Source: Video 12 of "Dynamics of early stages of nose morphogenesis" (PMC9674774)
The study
The author films living chicken embryos by time-lapse microscopy and follows tissue movements of the head, to ask how the eye and nose regions take shape and what mechanical forces may be involved.

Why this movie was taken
It belongs to the group of movies following the head, brain vesicles and eye region around and after the end of neurulation, before the nasal pit forms. No treatment is described. Imaging is in white light, without staining or fluorescence, so grey levels show tissue contrast only. Single panel; printed scale bar 500 µm; no clock. The candidate captions differ in view (dorsal, semi-ventro-lateral or ventral), magnification (4X or 10X) and duration (2, 4.5 or 7 h), so view and timing are unsure; the scale bar suggests a low magnification.

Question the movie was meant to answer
How do the shape, size and position of the head and eye region change over time?

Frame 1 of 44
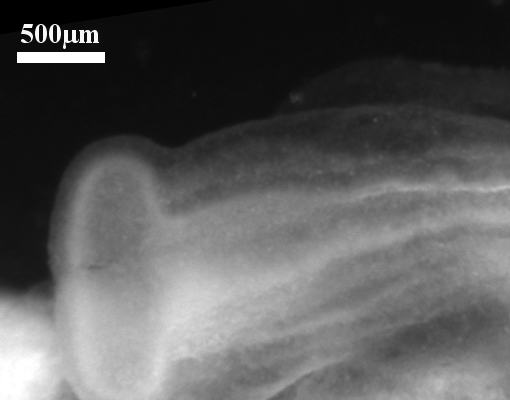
This is the head of a living chicken embryo, probably around the end of neurulation, when the closed neural tube swells into brain vesicles. The forebrain sends out paired optic vesicles, which press toward the surface ectoderm that will later form lens and, nearby, the nasal placode. Neuroepithelial growth, lumen pressure, and tension in the ectoderm and surrounding mesenchyme could all shape these parts. The movie asks how head and eye regions change shape and position, from which such forces might be inferred.

Here the forebrain and optic vesicles already form a transverse bar across the rostral end, making a T with the narrower brain behind. One vesicle ends in a rounded tip, with a paler rim that is probably neuroepithelium seen edge-on around a darker lumen. A dimmer layer, presumably ectoderm with some mesenchyme, covers the tip and dips into a notch just behind it, so the eye already bulges from the head's flank. A short dark cleft at the rostral margin, near the presumed midline, may be the last trace of the anterior neuropore. Caudally, long bands probably mark neural tube walls and underlying tissues, though the uncertain view prevents firm assignment. Contrast is unstained tissue brightness, so it identifies no cell type, and one frame cannot show movement.

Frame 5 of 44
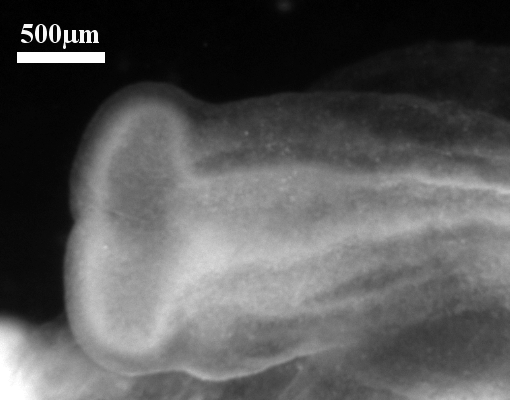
The head swings about its more caudal axis, carrying forebrain and optic vesicles together, so much of this displacement is whole-head movement rather than local tissue growth. Caudal bands keep nearly the same height at the trunk end while the rostral end shifts steadily, bringing the second vesicle's tip fully into view. Axial bending, relaxing membrane tension or passive drift could drive this; the frames cannot separate them.

The vesicle that was already in view leans a little more caudally, but the whole forebrain bar and the brain wall behind it turn the same way, so this lean is better read as part of the head's swing than as the vesicle bending. The angle where its caudal wall meets the brain does sharpen, a local change that fits the vesicle swelling beside its neck. The cleft lies between the two vesicles, supporting its midline position. It stays dark for most of the interval, then fades to a thin line, while the rostral margin keeps a shallow notch. Neuropore lips may be sealing, but changed tilt or focus could also hide an opening.

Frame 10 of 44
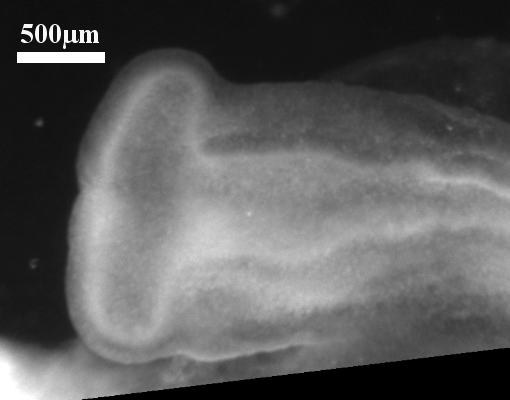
Both optic vesicles grow outward, widening the forebrain bar by very roughly a tenth from tip to tip. Measured from the midline notch, the two sides lengthen by similar amounts, near a tenth each, so head roll alone is a poor explanation. On the more exposed side the tip draws away from the vesicle-brain junction, the crease behind it becomes a narrow, sharp cleft, and the outer ectoderm follows, its shallow dip turning into a distinct corner. In other live chick embryos near the 10-somite stage, the optic vesicles widen while the angle at the forebrain's neck goes from obtuse to right-angled to acute [PMC10690058], which matches this. Neuroepithelial growth and lumen pressure could push the vesicles out against resisting ectoderm and mesenchyme; shape alone cannot separate these.

The exposed tip also moves caudally, but the opposite tip moves rostrally relative to the notch by the same angle, so the whole bar is turning rather than one vesicle bending back. The midline cleft becomes hard to see, though a faint trace may remain at the inner wall, and the rostral notch persists; this fits neuropore sealing without proving it.

The blank wedge that appears midway comes from a shifted field whose tilt matches that of the opening frames, so it does not explain the head's swing.

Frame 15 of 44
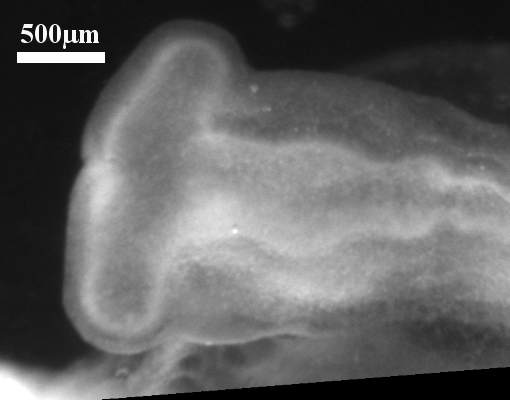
The forebrain bar keeps widening, by roughly another tenth from tip to tip, and both optic vesicles continue to lengthen away from the midline notch. Matched growth on the two sides is still hard to explain by head roll, and fits neuroepithelial growth with lumen pressure. The more exposed vesicle stands further out from the flank, sharpening the ectodermal corner behind it. Around the opposite vesicle, the outer layer flattens rostrally and becomes angular, possibly because ectoderm is stretched between the vesicle and its surroundings.

The brain walls behind, only faintly uneven before, become gently scalloped. On the exposed side, two constrictions about 0.7 mm apart now bracket a bulge, a spacing that suits a brain vesicle better than small neuromeres. In other chick embryos, pressure builds in the lumen as the neuropores close and helps expand the brain chambers while the constrictions between them deepen [PMC7618324]. That would suit this scene, but buckling from lengthwise compression, or a focus change, could look similar.

The rostral notch sharpens over a brighter midline wall, perhaps the closed neuropore region. The cleft survives only as a short dark dash on the inner face of that wall and fades by the end. Gradual image rotation explains about half of the bar's added tilt, but not its lengthening.

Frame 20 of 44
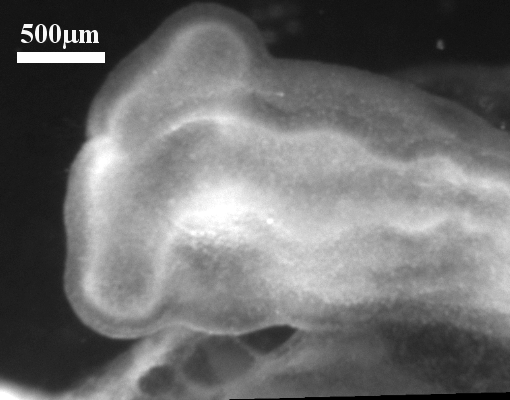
The forebrain is separating visually into a midline chamber and optic vesicles, while overall widening nearly stalls. At the base of the more exposed vesicle, a bright ridge starts at the vesicle-brain crease and extends steadily as an arc toward the rostral notch, where before the two interiors looked continuous. The ridge is probably neuroepithelium seen edge-on: either the vesicle's neck is narrowing toward a future optic stalk, or the forebrain wall is bulging over it. The rounder, more bulb-like tip fits the first idea; the second is favoured by the ridge running straight on from the scalloped brain wall behind it.

The opposite vesicle gains no matching arc, though its angle with the brain brightens and sharpens against darker, grainy tissue, probably mesenchyme. The midline notch also shifts toward the exposed vesicle, so that the opposite arm of the bar now looks the longer one. This asymmetry suggests some head roll; in other chick embryos the head turns onto its side around this stage. Below the head, a gap opens and widens between the ectoderm and the strands beneath, so the head may be lifting or these tissues stretching.

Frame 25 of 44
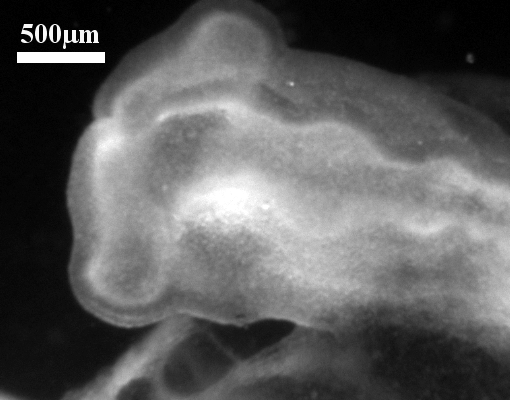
The exposed optic vesicle is being set apart more clearly from the forebrain, apparently from its caudal side inward. The bright ridge at its base sharpens and flattens, and a darker band opens along its vesicle side, growing from the vesicle-brain crease. On the forebrain side the ridge now ends in a crisp edge against a dark interior, probably the lumen, so it reads as a neuroepithelial wall very roughly 60 µm thick in this view. It ends short of the rostral notch, so the vesicle and midline chamber probably still communicate there, as expected if a wide neck is narrowing toward an optic stalk. A forebrain wall bulging over the vesicle could give the same picture.

Tip-to-tip width hardly changes, so the vesicles reshape without clear further outgrowth, yet the brain wall behind keeps bulging and its constrictions deepen, so brain vesicle swelling probably continues. The exposed tip shifts slightly caudally, while the opposite vesicle's caudal wall blurs and the outer layer over its tip shows a double contour. This asymmetry strengthens the case for head roll, with part of that wall leaving focus. Beneath the head, the gap keeps enlarging and the strands thin, consistent with continued lifting or stretching.

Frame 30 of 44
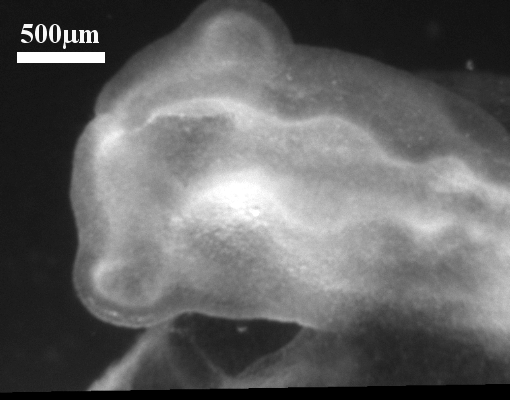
The forebrain wall appears to spread further over the base of the exposed optic vesicle. The bright ridge between them broadens into a pale band that roughly doubles in width, from near 60 to 110 µm, because its outer edge advances toward the vesicle tip while its inner, lumen-side edge stays almost still. Rostrally it continues as a thin, crisp line that nearly reaches the midline notch, so the passage I inferred there is no longer obvious. A deepening neuroepithelial fold could be narrowing the vesicle's neck, but the dark band on the vesicle side fades rather than deepens. A forebrain wall that bulges over the vesicle, or comes to overlap it as the head rolls, therefore fits better. The bulge in the brain wall behind also keeps growing, which suits continued vesicle swelling.

The opposite vesicle looks rounder and shorter at its tip, with one wall bright and the rest blurred. Tip-to-tip width barely changes, so a changing viewing angle may explain this better than shrinkage.

Beneath the head, a small tag on the surface layer separates and stays behind as the gap widens several-fold and that margin smooths. This supports the head pulling away from underlying tissue, though what drives the movement is not visible.

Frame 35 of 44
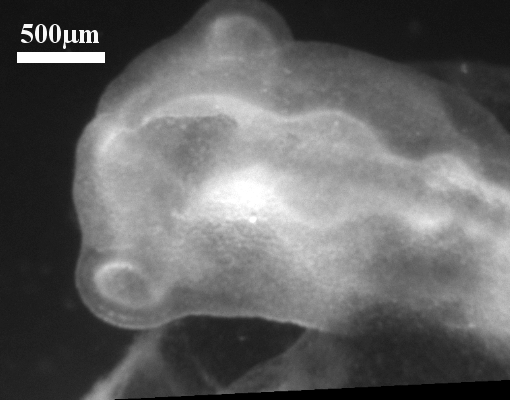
The opposite optic vesicle now gains a clear inner boundary of its own. Its bright wall, a short hook at first, extends around the medial side step by step until it nearly closes an oval about 300 µm long around a darker interior. If that wall is neuroepithelium seen edge-on, the vesicle's neck may be narrowing here. The head could instead be rolling until this vesicle is viewed more end-on, and early infolding toward an optic cup is possible, though no lens pit is visible to support it.

The outer layer stays separate from the oval and keeps its double contour, while the rostral flank dips more sharply beside the vesicle, so the eye bulge stands out better. On the exposed side, the pale forebrain band broadens a little more and its outer edge gains on the vesicle tip, so less of that vesicle stands clear of the brain. Losing view of one vesicle's base while the other turns end-on is what head roll would produce. Tip-to-tip width again barely changes, favouring reshaping or changing view over outgrowth.

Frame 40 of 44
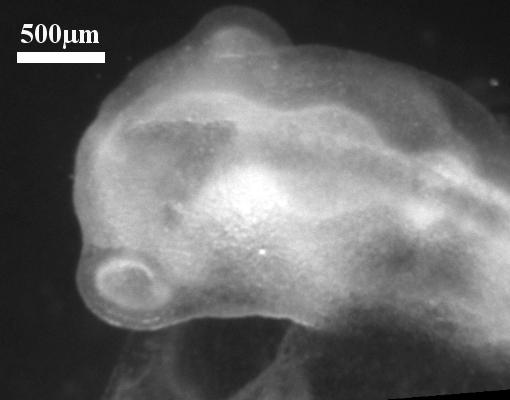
The head appears to keep turning relative to the viewer, so the two optic vesicles now look less alike. On the opposite side, the inner boundary thickens and forms a nearly complete, slightly larger oval with a brighter interior, while the outer ectoderm keeps its contour. The exposed vesicle stands out less: the part clear of the forebrain band shrinks from roughly 450 to 370 µm, its inner outline flattens and fades, and a short straight line marks its base. Such complementary change fits roll, with the opposite vesicle seen more end-on, better than matching neck narrowing on both sides. Optic cup formation remains possible, but no lens pit is visible.

The thin line closing off the exposed vesicle's base softens and the rostral notch flattens, while the forebrain band goes on broadening. Both favour a brain wall overlapping the vesicle rather than a neck pinching shut. A small dark spot deepens beside the bright midline tissue; it may be a local pit or recess, though its identity is unclear. Much of the brightening of the oval, the spot's darkening and the blurring of the strands beneath the head falls at the last step, suggesting a sudden change in position or focus on top of the slower turn.

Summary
The early chick head takes shape as forebrain neuroepithelium pushes optic vesicles outward beneath surface ectoderm and mesenchyme. Growth, lumen pressure and tissue resistance may all contribute, but none was measured. There is no clock, so I time events by frame; the last four frames repeat frame 40. The scale, and a sister movie with a labelled neuropore that suits the 10X caption, suggest this is the 4X dorsal movie of about 4.5 h, but that is unconfirmed.

In frames 1–5 the whole head swings, and it goes on turning more slowly to frame 15; image rotation explains only part of this. In frames 5–15 both optic vesicles lengthen about equally, widening the bar from roughly 1.7 to 1.9 mm, and a midline cleft, possibly the closing anterior neuropore, fades. From about frame 15 the brain walls become clearly scalloped, and their bulges deepen until frame 35.

After frame 15 width plateaus, just below 2 mm. From about frame 16 an arc appears at the exposed vesicle's base, continuous with the brain wall; by frame 30 it is a broadening band that covers more of the vesicle. The opposite vesicle becomes a closed-looking oval by frames 35–40. These opposite changes suggest that head roll, perhaps with forebrain swelling, explains much of the late change. Meanwhile, from about frame 20, a gap widens beneath the head as it separates from underlying strands.

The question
The movie answers partly. Early on, the eye region enlarges: the forebrain bar widens, both vesicles lengthen, and the exposed one makes a sharp cleft with the brain (frames 5, 10 and 15). The caudal lean of the exposed vesicle mostly follows the turning of the whole head. Head shape changes from a smooth T to a bar with distinct eye bulges and scalloped brain walls (frames 10–30). Later, overall width hardly changes while the two eyes come to look different (frames 30–40), probably more from turning than growth.

Position is the weakest part, because image rotation, drift and uncertain view mix with real head movement. Without a clock, rates cannot be given. Forces cannot be read from shape alone, and no nasal pit is identifiable.

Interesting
1. Brain-wall scalloping. Neighbouring constrictions on the exposed side lie roughly 0.7 mm apart at frame 20, which fits brain vesicles such as the midbrain better than small neuromeres. The relief nearly doubles between frames 15 and 35, after the eye bar has stopped widening. In other chick embryos, lumen pressure rises once the neuropores close and helps expand the brain [PMC7618324]. I am fairly sure of the pattern, less of its identity or cause, since roll could exaggerate it. Otx2 and Gbx2 staining could identify boundaries; changing lumen pressure would test whether pressure makes the bulges.

2. Double contour over the opposite vesicle (from about frame 22 to 40). It could be thickening lens ectoderm, or amnion lying over the head. My confidence in either is low. Sections stained for Pax6 and δ-crystallin, or removing the amnion before filming, would distinguish them.

3. Dip in the flank between the opposite vesicle and rostral midline (frames 35–40). The ectoderm there may be held back while the eye bulges, near where the nasal placode might form. The dip is clear, but its link to the nose is a guess. Dlx5 staining and fate mapping could test identity, and laser cuts could test tension.

